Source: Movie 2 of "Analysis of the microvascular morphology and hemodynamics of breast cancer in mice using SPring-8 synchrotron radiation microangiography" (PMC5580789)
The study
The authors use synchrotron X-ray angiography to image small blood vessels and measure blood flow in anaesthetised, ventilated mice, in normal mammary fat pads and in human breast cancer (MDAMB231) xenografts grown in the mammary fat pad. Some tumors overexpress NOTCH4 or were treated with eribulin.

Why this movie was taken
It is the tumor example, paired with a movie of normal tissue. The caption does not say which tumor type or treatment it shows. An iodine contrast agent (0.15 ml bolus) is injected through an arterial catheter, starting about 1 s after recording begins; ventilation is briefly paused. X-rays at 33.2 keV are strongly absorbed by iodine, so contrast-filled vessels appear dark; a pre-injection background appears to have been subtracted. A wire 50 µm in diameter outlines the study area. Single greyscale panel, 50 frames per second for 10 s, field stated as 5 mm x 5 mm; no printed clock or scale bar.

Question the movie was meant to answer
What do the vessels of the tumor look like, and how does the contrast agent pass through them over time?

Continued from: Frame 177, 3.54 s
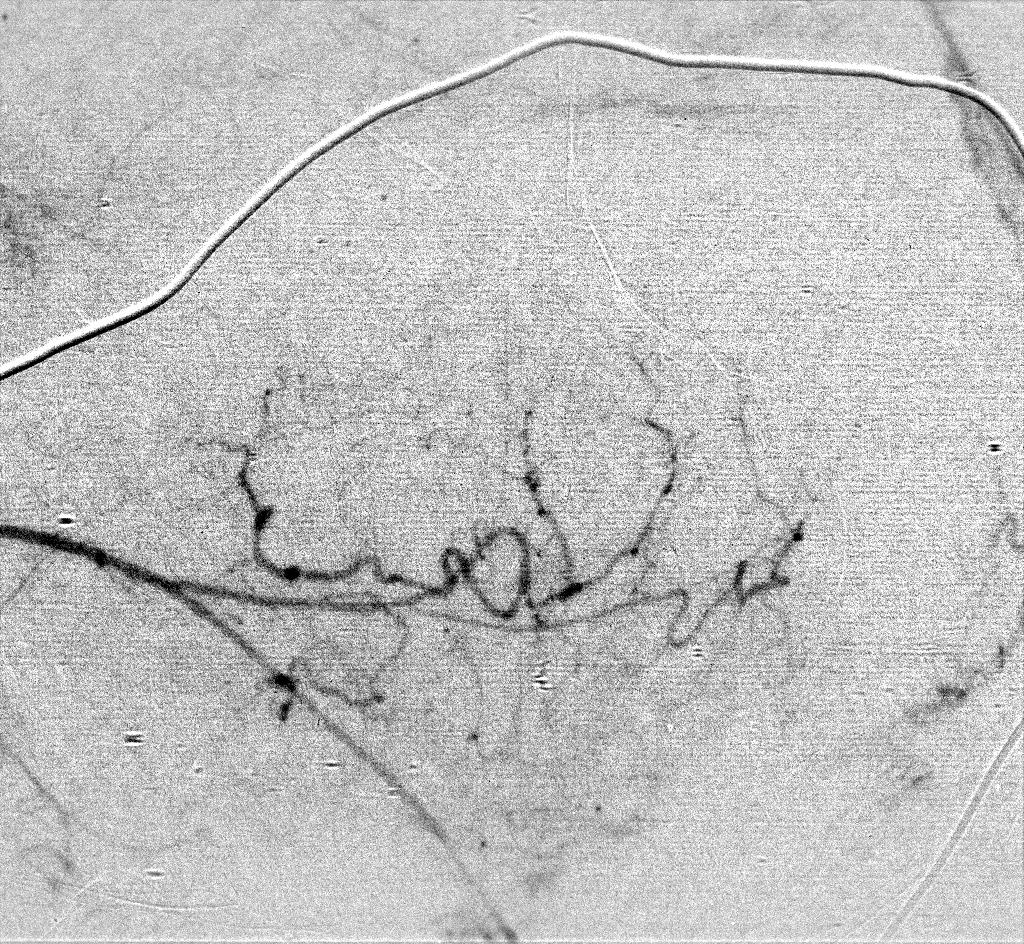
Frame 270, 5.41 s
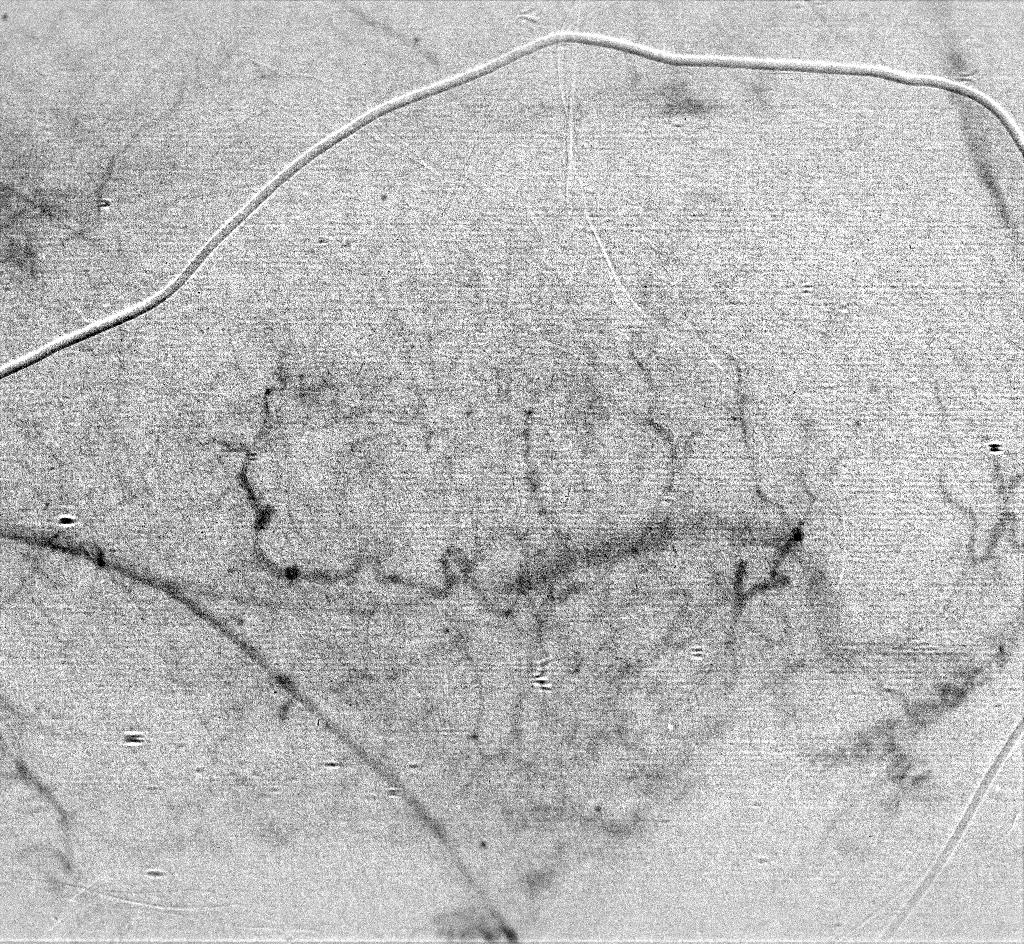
The tumor's circulation has passed from arterial filling to small-vessel and probable venous filling. The feeding artery and central coil have paled as iodine-free blood washes through, and the coil fades further from 5.11 to 5.41 s. Meanwhile a fine mesh and haze fill the tissue below the artery and spread above the coil, so the upper region I called nearly empty is partly perfused, only late, though its outermost part stays sparse.

A broad, soft-edged band about three times the wire's width, emerging from about 4 s, now runs from beside the coil toward the right-hand vessels. Its late appearance, width and dilute contrast suggest a draining vein. If so, the first iodine took roughly 2.5 to 3 s from artery to vein.

Clearance is uneven: the knotted left branch and a short zigzag segment at the right stay dark while their supply pales. Both also filled about 0.5 s after the feeding artery, so much of this lag may simply be the bolus passing later along longer, winding paths; slower flow could add to it. Leakage could add to the haze, and only later washout would separate it from blood still in the vessels.

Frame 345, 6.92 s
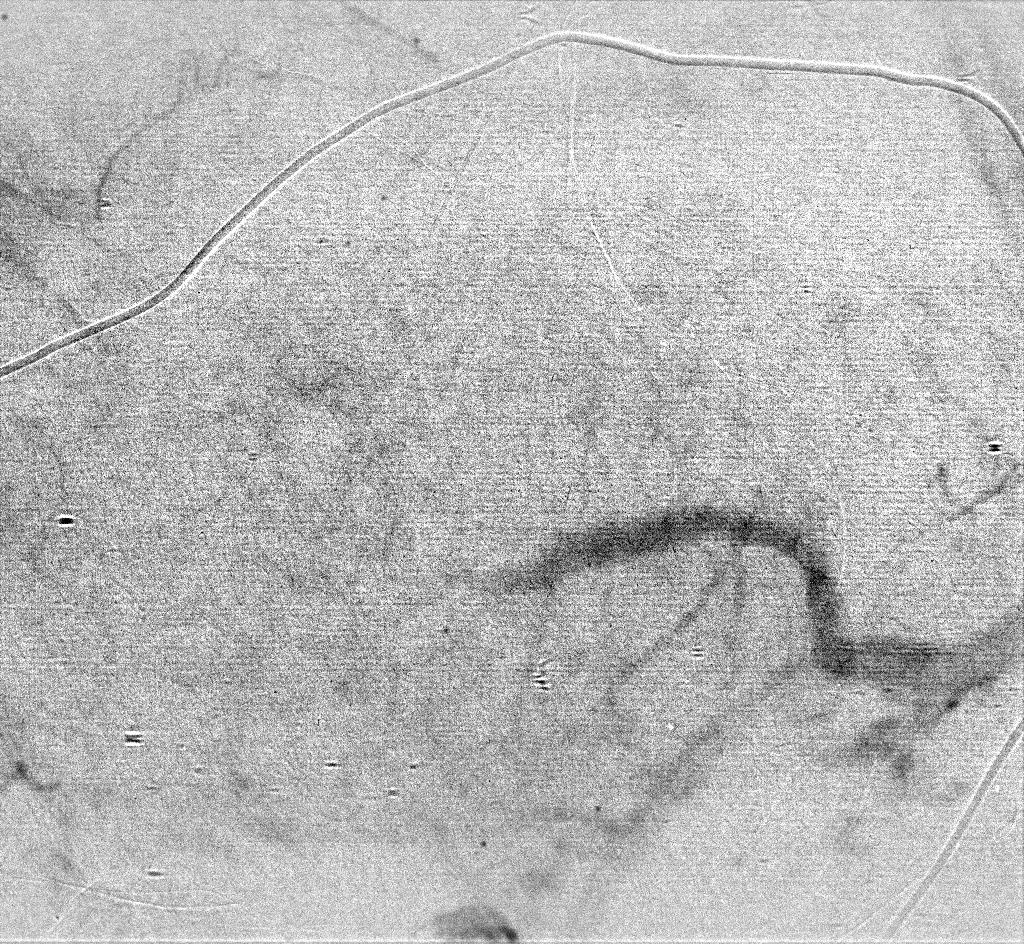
The tumor's circulation is now in its venous phase: the arteries have washed out, and iodine-carrying blood is collecting in a large draining vein. The feeding artery and coil have almost vanished, while the broad band I tentatively called a vein at 5.41 s has darkened along its whole course, including the faint descending part. It tapers near the former coil, is about 150 to 175 µm wide along its arch, reaches nearly 250 µm beyond the bend, and turns toward the right-hand vessels. Thin tributaries join from below, which, with the later darkening downstream, supports drainage in that direction. A fainter oblique band below may be a second vein.

The knotted left branch and the zigzag segment have cleared too, somewhat less than a second after their supply in the left branch, in keeping with their later filling. Diffuse haze remains across much of the tumor, including parts of its upper region. Slow small-vessel transit probably contributes, but leaked contrast is not excluded.

The tissue now swings outward about every 0.58 s, slower and larger than the earlier 0.2 s nudges, which suits breathing better than the heartbeat. The vein's darkness barely varies through these swings, suggesting fairly steady outflow rather than pulses of contrast.

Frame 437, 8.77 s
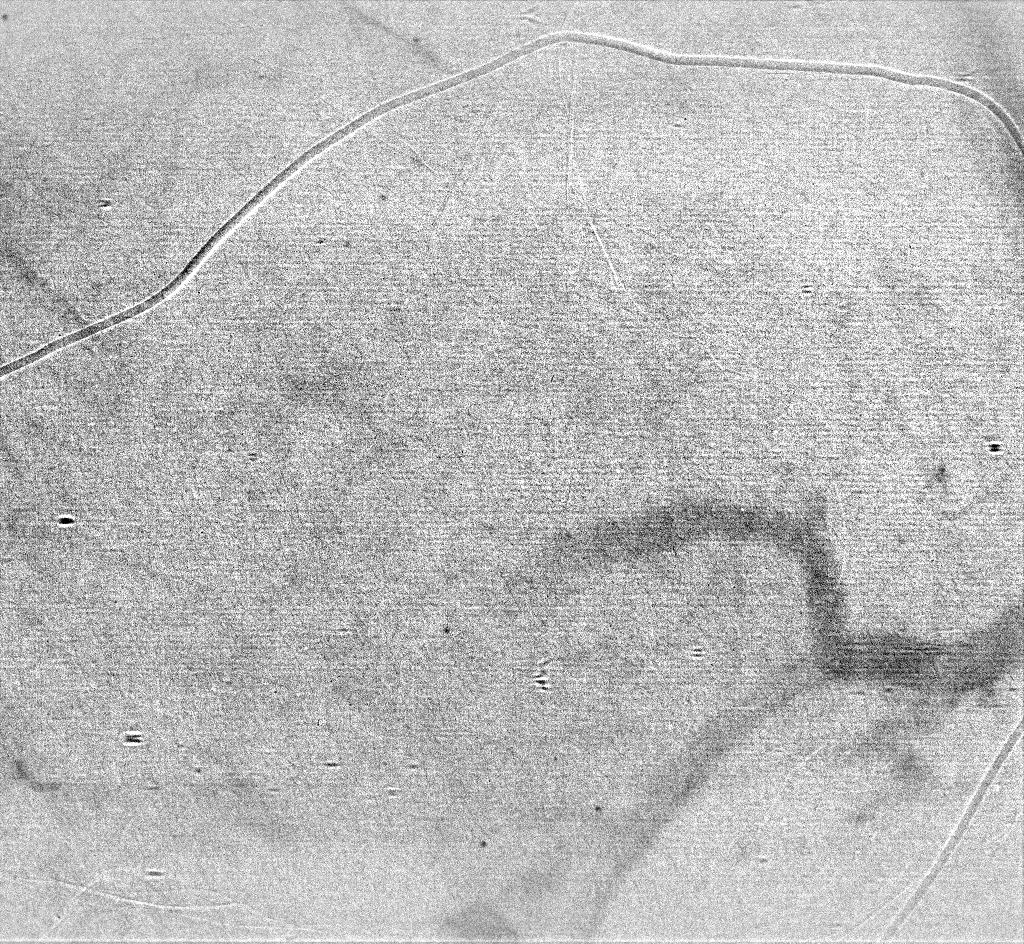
The tumor is still draining, and its veins are now emptying from the upstream end. The main vein pales along its arch, and the thin tributaries below it have almost vanished, while its downstream stretch near the right margin stays dark and stands out further from its surroundings. That gradient strengthens the case for drainage toward the right-hand vessels.

The faint oblique band I suspected was a second vein is now a smooth, broad channel along the tumor's lower margin, joining at the main vein's bend. It enters from beyond the imaged field and fills later, so it probably drains a slower or more distant bed and helps keep the shared outflow dark. At the upper-right wire the early artery has paled, and a broader vessel beside it has darkened instead, as expected of an artery and its companion vein.

Haze hardly changes in the upper and left tumor while fine vessels clear; only the bed below the former artery loses about a quarter. Slow capillary transit or leakage through immature endothelium could hold it. The feeding artery itself darkens again very slightly near 8.5 to 9 s, to less than a tenth of its first peak, suggesting recirculating iodine.

The outward displacement here is one of the regular swings about every 0.58 s, and the venous pattern survives it, so it reflects contrast passage.

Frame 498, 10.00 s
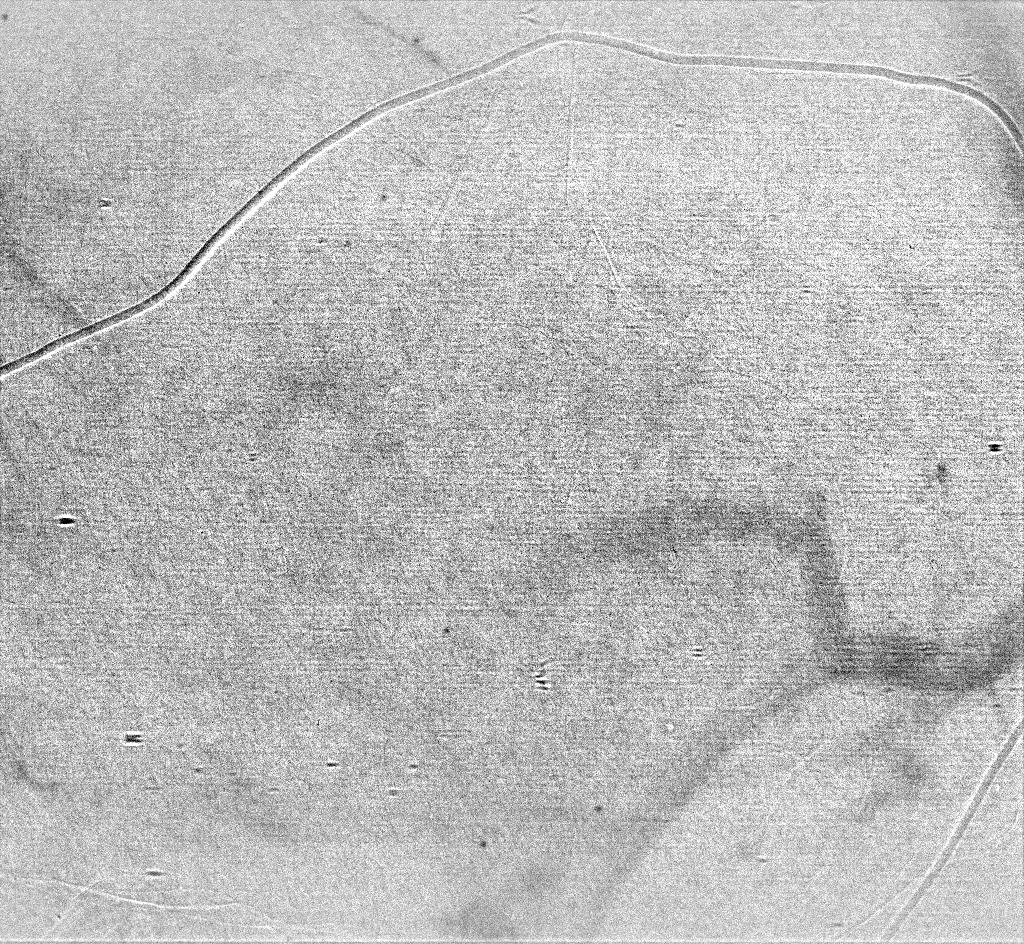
The tumor is still emptying as the recording ends, with its veins in a slow, dilute washout tail. The main vein's arch and descending part are clearly paler by 9.70 s than at 8.77 s, then change little through 10.00 s. The shared outflow and the later-filling second vein also lighten modestly, so the downstream darkening I noted at 8.77 s has turned into decline, though this stretch remains darkest.

The feeding artery's faint second darkening eases again, yet the veins still carry iodine about 8.7 s after contrast first appeared. Blood arriving late through slow tumor vessels is the likeliest source, with dilute recirculating iodine adding a little. Haze in the left and upper tumor holds a nearly constant level without resolvable fine vessels. Slow capillary transit would eventually clear and leaked iodine would linger, but complete washout was not recorded, so leakage remains untested.

The outward displacement at 9.70 s is the tail of the last swing in the 0.58 s series, about 100 per minute, and mostly relaxes by 9.78 s. This regularity fits breathing, while the weaker return near 9.92 s is closer to a heartbeat in size.

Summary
This human breast cancer xenograft lives on blood from host vessels, and the iodine bolus shows arterial supply, small-vessel passage and venous drainage in turn. Until about 1.3 s no vessel carries clear iodine, and the tissue is only nudged, probably by a heartbeat near 300 per minute. A feeding artery about 50 µm wide appears by 1.37 s and carries contrast into a tight central coil by 1.45 s. By about 2 s the main branches are laid out: a fairly straight, probably host branch, the coil, and thin, irregular branches that fill 0.1 to 0.6 s after it. Arterial contrast peaks near 4 s and has halved by 5.5 to 5.9 s, while mesh and haze mark small-vessel filling. The main vein emerges from about 4 s and is darkest near 7 s; its outflow is darkest around 7 to 9 s and still dark at 10 s. A second vein fills late along the lower margin and joins it. The bolus therefore enters quickly but leaves slowly, probably because paths through the tumor differ in length and speed.

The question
The movie answers this well for order and shape. A smooth feeding artery (1.45 s) leads to a coil and knotted, irregular branches (3.54 s), drained by broad veins of about 150 to 250 µm (6.92 to 10.00 s). First contrast takes about 3 s from artery to shared outflow, and the main vein peaks about 3 s after the artery. In the study's normal-tissue movie, a long, nearly straight artery gives regular side branches and a vein follows its course. Its main artery-to-vein delay is also about 3 s, so the tumor's main route is not obviously slower. What differs is retention: haze in two normal regions loses more than half its peak by the end, while haze in the left and upper tumor stays almost constant. These are single examples with separate injections. Capillary speed, leakage and complete washout are not resolved, and nothing links the features to NOTCH4 or eribulin.

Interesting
1. Tumor haze outlasts the fine arteries, unlike haze in normal tissue. Slow transit or leakage could hold it. Recirculation probably adds little: the artery darkens again only faintly near 8.7 s. Ordinary small iodine agents leave capillaries in normal tissue too (PMC5101864), and some haze also persists outside the wire, so my confidence in a tumor-specific cause is moderate. Longer recording, with small iodine tracers compared against large ones confined to blood, would separate these.

2. The two veins peak almost 2 s apart, near 7 and 8.8 s, before sharing an outflow. The second enters from beyond the field, so it may drain slow tumor, distant tissue or both. I am confident of the delay, less so of its source. Three-dimensional vessel tracing could test it.

3. Two rhythms move the tissue. A 0.2 s nudge, probably the heartbeat, is present before contrast and persists between the first slow swings. From about 2 s larger outward swings appear, their spacing shortening from 0.9 s to a steady 0.58 s. The normal-tissue movie shows the same pair, with slow swings from about 4 s. Breathing effort returning during the ventilation pause, or resumed ventilation, is likely; a slowed heart is not needed. ECG and airway recordings would decide.

